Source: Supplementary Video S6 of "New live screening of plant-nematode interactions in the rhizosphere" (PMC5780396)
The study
The authors build small glass chambers filled with transparent soil (milled Nafion particles in a liquid of matched refractive index) and test light sheet biospeckle imaging and confocal microscopy for watching free-living nematodes, extracted from local field soil, in soil-like conditions.

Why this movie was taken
It is one of the confocal time-lapse sequences of nematode behaviour in transparent soil. It films a plant-feeding nematode; its species is not given. Soil particles are stained with sulforhodamine B (described as red; they look magenta in this file). The space between particles is filled with Percoll, a silica colloid, plus calcofluor, and is shown in green (488 nm excitation). Neither colour is a reporter of nematode activity. The grey detail looks like a transmitted-light channel, but the supplement does not say so. Single panel, 50 frames; no frame interval, magnification or scale bar is given for this movie.

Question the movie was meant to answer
Can an individual nematode be followed among soil particles at this resolution, and what does it do there?

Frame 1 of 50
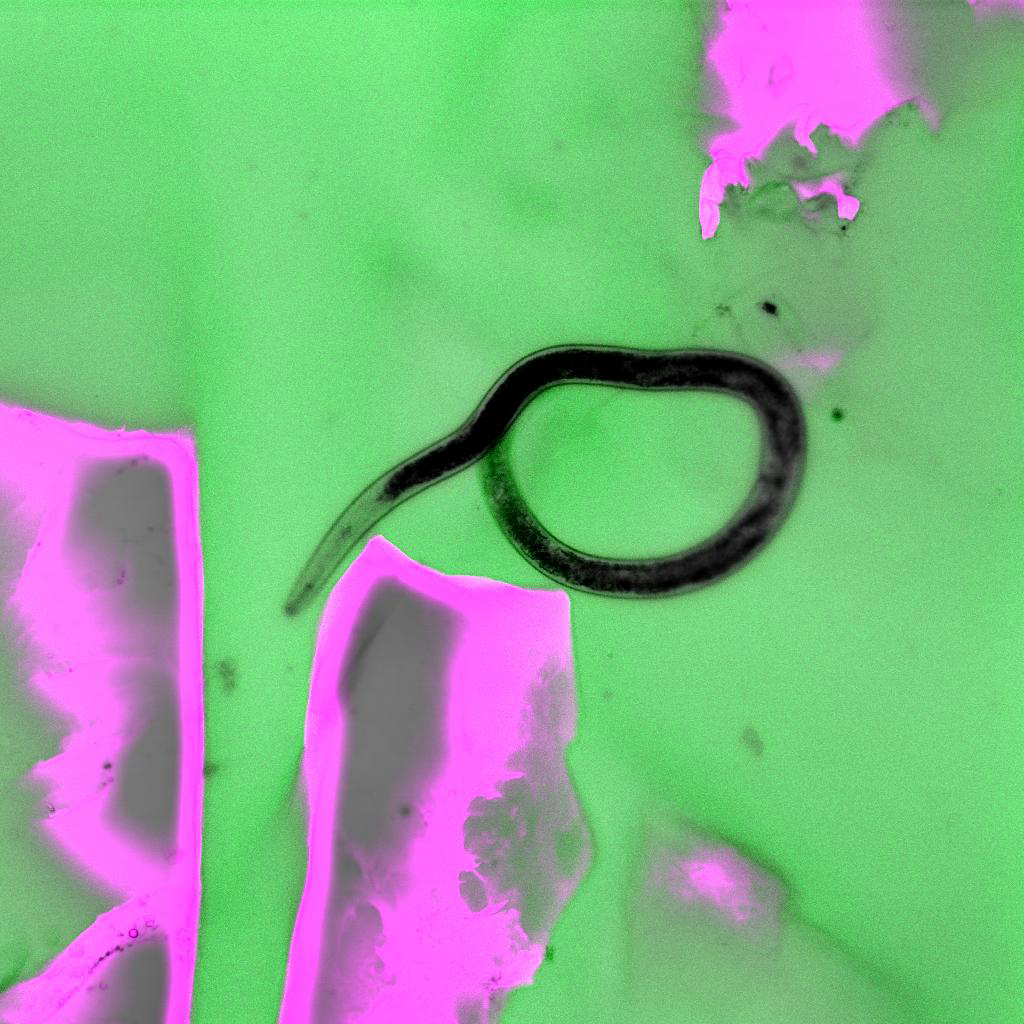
The animal is a plant-feeding nematode in a pore of artificial soil, with Nafion particles, marked by sulforhodamine B, as walls and Percoll filling the gaps. Neither dye reports its activity, so behaviour must be read from posture and position. A nematode is a pressurised tube: longitudinal muscles contract on one side at a time against a fluid-filled body cavity and an elastic cuticle, producing dorsoventral bends. Passed along the body, these bends drive it forward or backward by pushing on fluid and, in soil, on particles. Plant feeders typically pierce root cells with a hollow stylet, but no root is visible here. The movie asks whether one animal can be followed, and how it moves, among such obstacles.

Now the worm is bent into a nearly closed loop, with its far end passing across its own body and blurring out of the focal plane, so it occupies the pore in depth. Most of the trunk is opaque, probably because intestinal cells are packed with lipid stores, which suggests a well-provisioned animal. The clear, tapering end is probably the head. It carries a dark cap, a fine rod ending in a spot, and a second dark spot farther back: the layout of the lip framework, knobbed stylet and median pharyngeal bulb of a spiral nematode (PMC10974908). It lies beside a particle's corner, at the mouth of a channel between two particles. One frame cannot show whether it is exploring, turning or still.

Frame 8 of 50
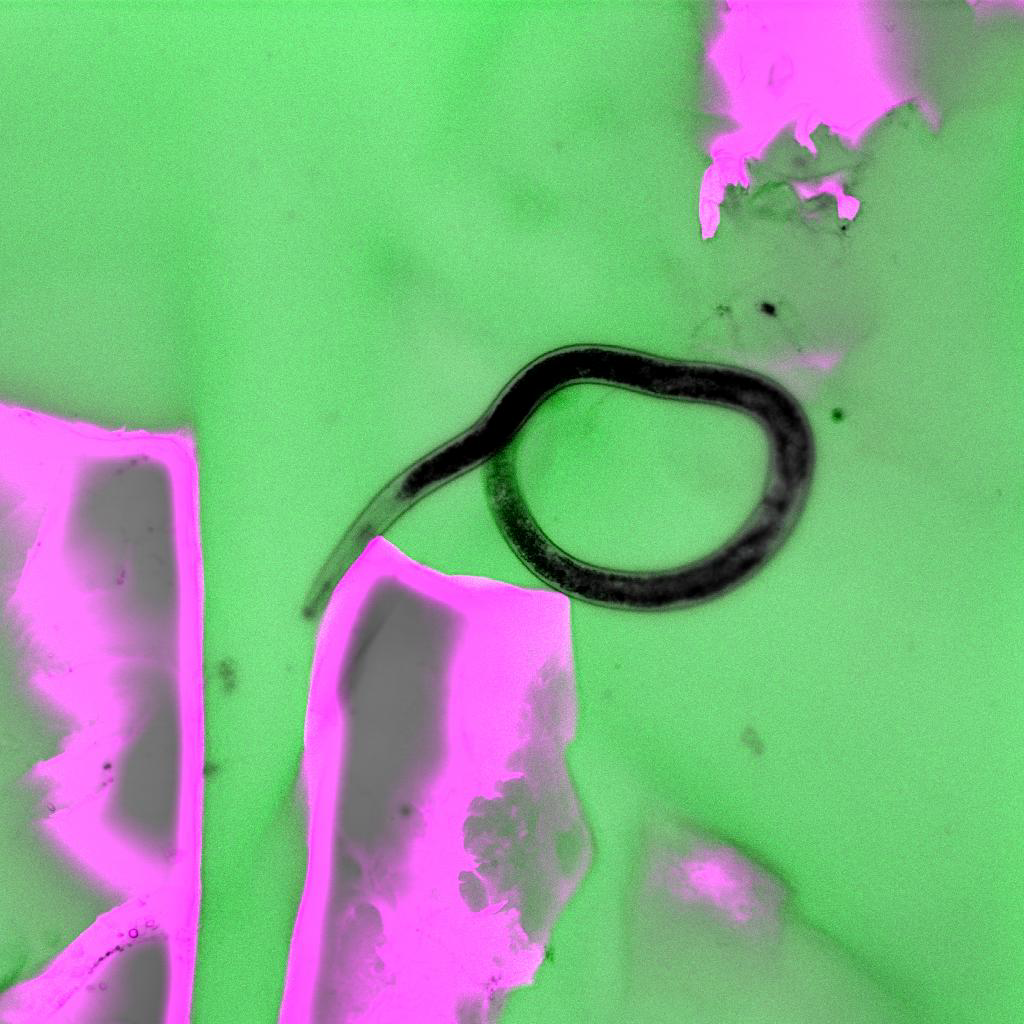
The worm is slowly shifting its body back into the pore rather than pushing on into the channel. The loop widens first, its trunk bulging away from the crossing point, while the clear tip stays almost still. Only in the last couple of frames does the tip follow, swinging in against the flank of the particle. The soil walls and nearby debris stay put, and the body's parts move by different amounts at different times, so this is not drift of the sample or the whole animal.

Body-wall muscle along the loop is probably relaxing or changing its bend slightly, letting the pressurised tube spring wider and draw the thin end back. The shallow bends shift only a little, with no clear propulsive wave crossing the body, so this looks more like postural adjustment than crawling. Since the clear end is probably the head, this is a small retreat from the channel.

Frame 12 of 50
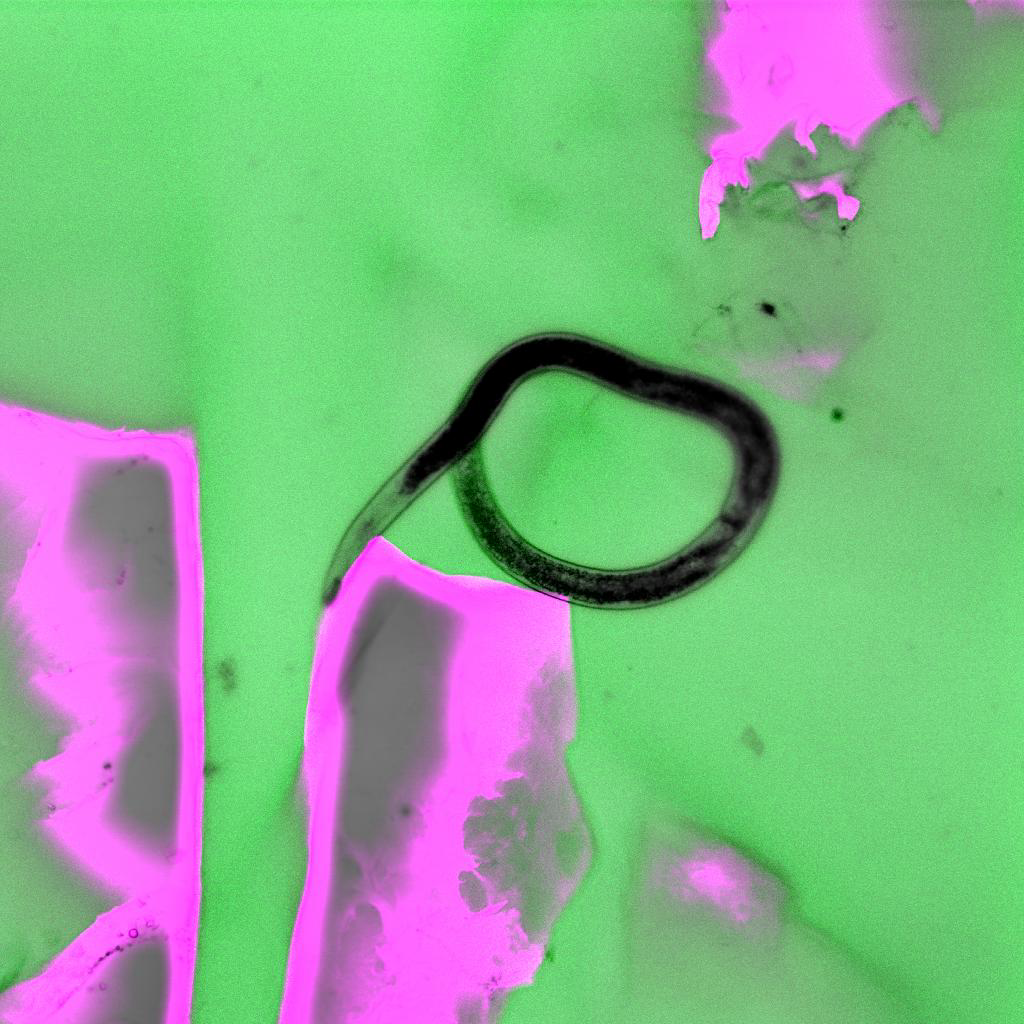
The worm now combines two movements: it keeps withdrawing its clear end from the channel, then swings its looped trunk toward that same channel. The tip leads, sliding back step by step along the particle's flank, while the loop holds its place until the last two frames and then shifts quickly. The front of the opaque gut barely moves. The stretch from the dark cap to the spot behind the rod shortens in projection, while the spot's distance from the bulb farther back hardly changes, so the foremost part of the head is tilting out of the focal plane rather than being hauled back with the trunk.

The loop keeps roughly its size, but the bends on its upper side and far shoulder sharpen. That weakens my earlier idea of passive relaxation and springing wider: tighter curves probably mean body-wall muscle is contracting on the inside of each bend, with the particle perhaps providing a foothold. The bends have not travelled far enough to call this crawling. It could be the start of reversing or reorienting.

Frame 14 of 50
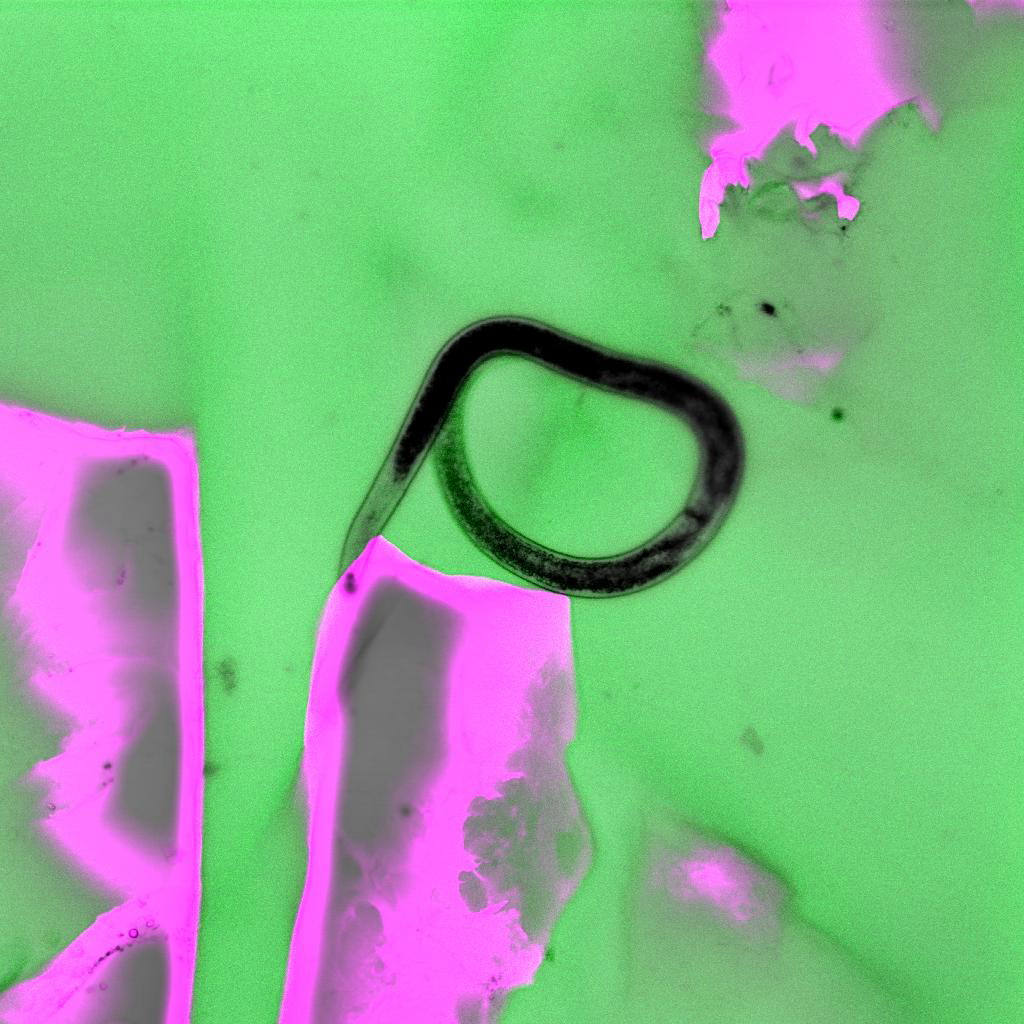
The worm is swinging as a lever around the particle's corner: its looped trunk keeps moving toward the channel side over both intervals, while the clear tip swings the opposite way and now overlaps the particle's edge. The clear region lies against the corner near the turning point, which supports the foothold idea. The cap and the spot behind the rod now almost coincide, while the spot and bulb keep their distance, so only the very front of the head is steeply tilted; it is probably passing above or below the particle.

Body-wall muscle is probably reshaping the front of the gut region. The slight counter-bend there straightens, and the upper bend sits a little closer to the clear end. A pale patch crossed by a dark bar, possibly the vulva, shifts with the far side of the loop and keeps its place in the curve. The trunk is therefore mostly being carried sideways, not sliding along its own track as in efficient crawling. Bends moving toward the probable head would suit backing up, but this shift is too small to decide.

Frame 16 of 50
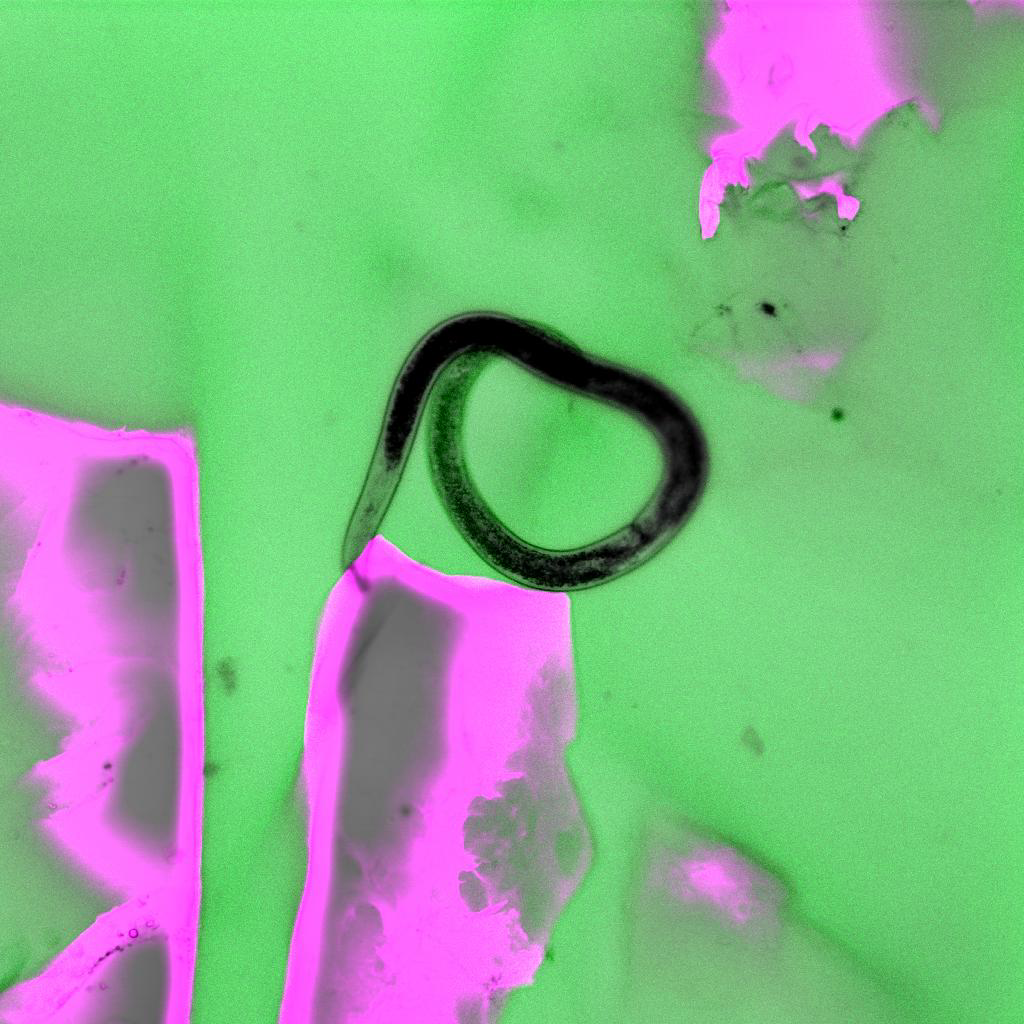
The worm is now starting to slide along its own curve, away from the clear end and back into the pore. The possible vulva slips round from the far side toward the base of the loop, about half a body width farther than the loop itself moves. The gut's front edge draws slightly away from the particle's corner, and by the current frame part of the opposite limb shows beyond the outer edge of the upper bend, deepening the body's overlap with itself.

Meanwhile the counter-bend deepens and lies closer to the clear end along the body. Alternating body-wall contractions are therefore probably passing toward that end, driving the animal the other way. This revises my reading of pure sideways carriage, though the loop still swings toward the channel, so there is considerable slip. The tip stays at the corner, its dark end pivoting over the particle's edge. With the clear end as the probable head, the worm is backing up.

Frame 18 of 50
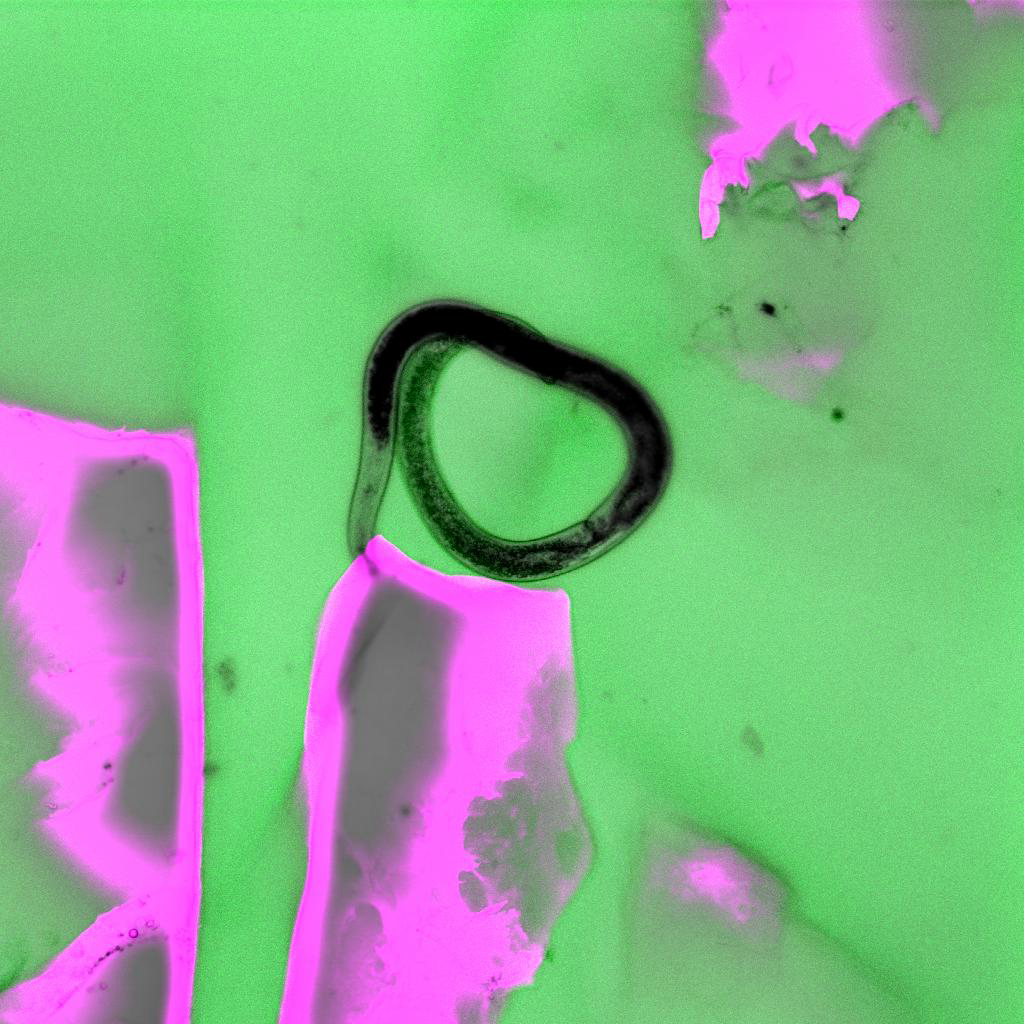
The worm is shifting from swinging to hauling its clear end out. Over the first interval the whole loop still sweeps toward the channel; over the second, that sweep slows, the gut's front edge lifts away from the particle's corner, and the dark tip pulls back across the particle's edge. The clear region keeps about the same length, so the end is now being drawn along with the trunk rather than merely curling, as it did earlier.

The upper bend tightens and sits closer to the clear end, and the counter-bend sharpens where the gut begins. This strengthens the case for muscle contractions travelling toward that end and pushing the animal the other way. Slip remains large, because the possible vulva moves only slightly farther than the loop. The limb crossing the upper bend protrudes, then tucks back, and a small dark nub appears at the trunk's inner margin. That may be the opposite end, the tail, emerging, but its identity is uncertain.

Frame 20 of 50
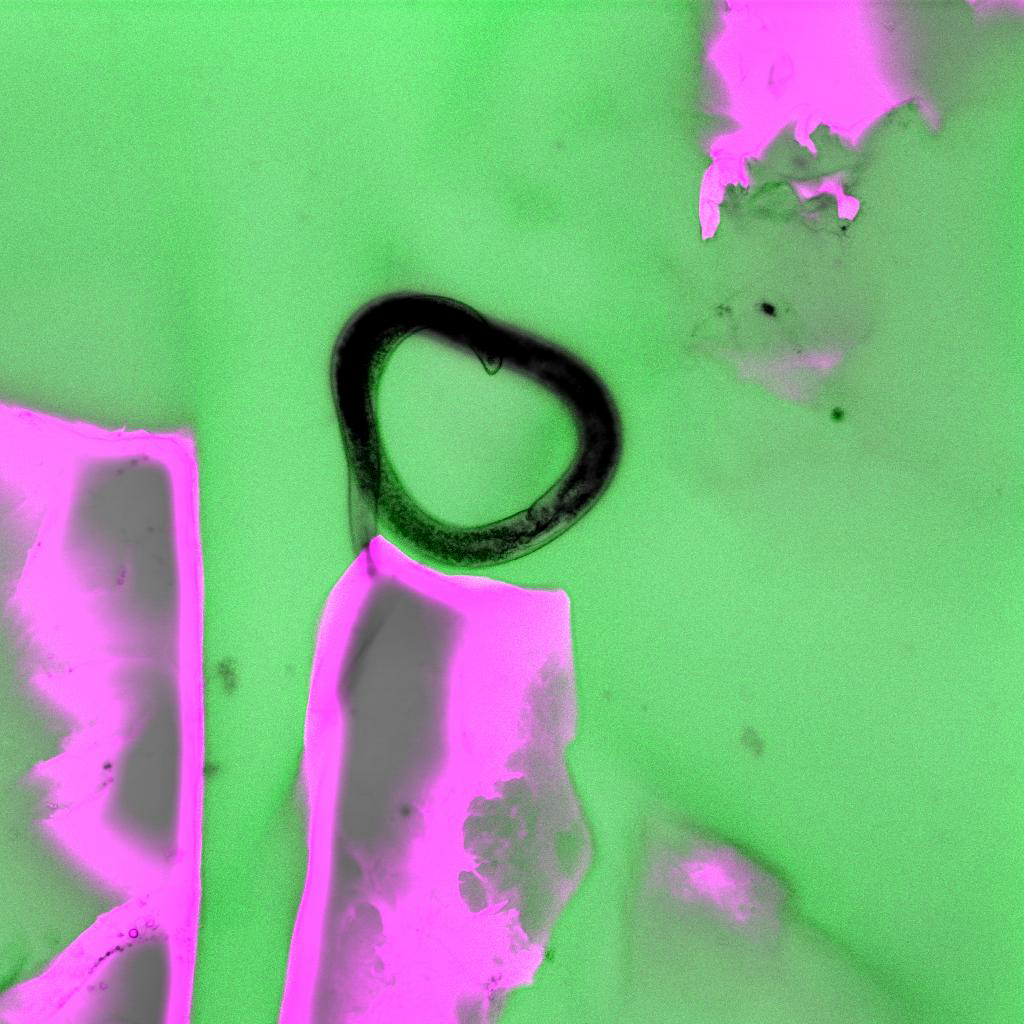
The worm is closing its coil onto itself while pivoting around the particle's corner. The loop sweeps toward the channel, faster in the first interval than the second, and the granular inner limb moves farther than the gut's front part, so the gap between them closes and they overlap. The clear tip stays at the corner as the clear region swings more upright, so the hauling-out I described has not continued.

The possible vulva moves little more than the loop, so lateral swinging and slip still outweigh sliding along the track. Body-wall muscle on the inside of the bends is probably holding the coil while contact at the corner resists the tip's movement.

The nub now protrudes as a rounded, clear-edged tip, strengthening the idea that it is the opposite end, crossing the upper bend. Its blunt shape and the granular gut extending far along that limb suggest a tail. That agrees with the stylet-like rod and spot still visible in the clear end over the particle's edge, which mark it as the head.

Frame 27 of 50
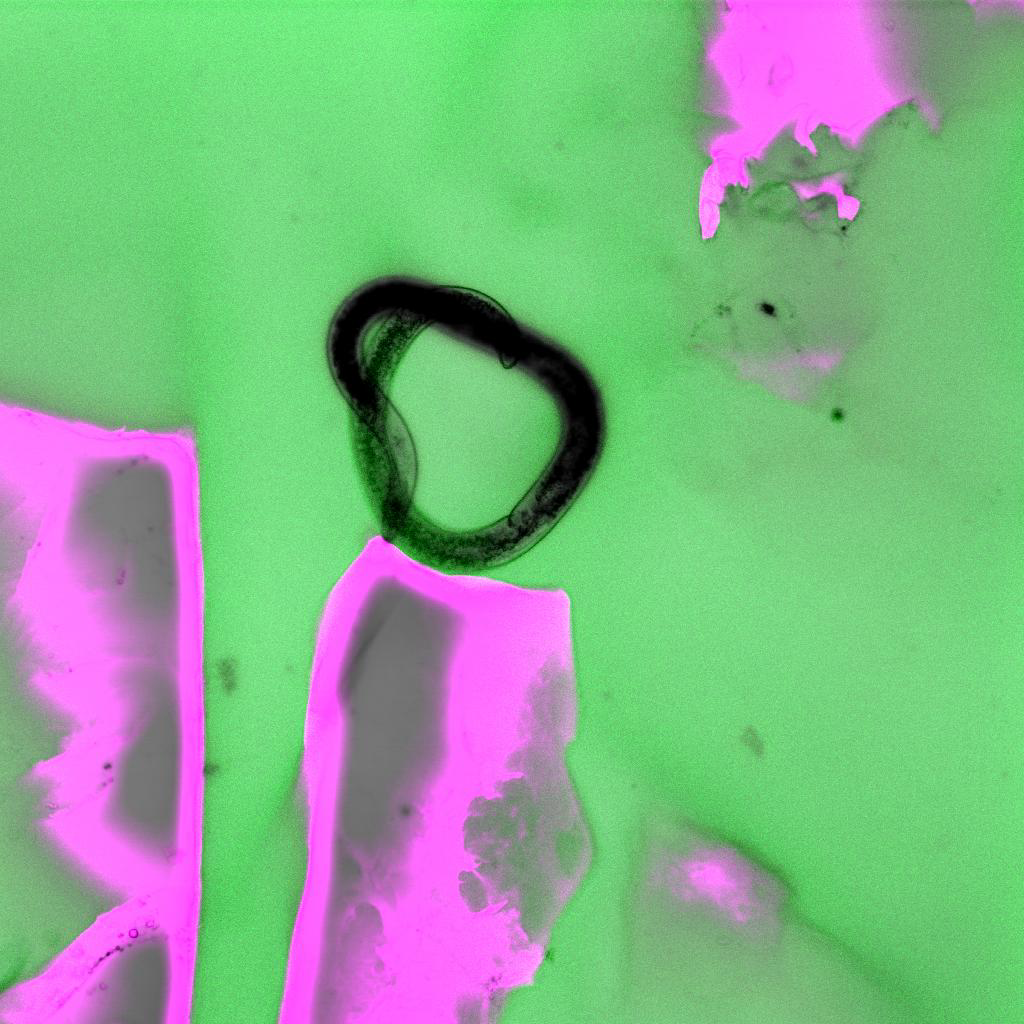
The worm has bowed its clear, probable head end across its own hind body while the tip itself stays at the particle's corner. At first the clear region is drawn up against the corner, its tip sliding only a short way along it; then, around the middle of the interval, the clear region flips quickly to the inside of the loop. It bows into the pore while the granular limb shifts to its outside, leaving a gap between the limbs higher up. The overlap I read as the coil closing was therefore the start of this crossing.

The reversed curve just behind the clear end suggests that body-wall muscle on opposite sides is bending neighbouring segments in opposite directions. If the corner is holding the tip, the clear region may also have buckled like a rod pressed between two held ends, which could explain the fast phase; contact cannot be proved, because the tip may pass above or below the particle. The probable tail tip creeps along the upper bend against the loop's sideways shift, supporting slight tail-first sliding. Most displacement is still bending, so this looks more like reorientation in place than efficient reversal.

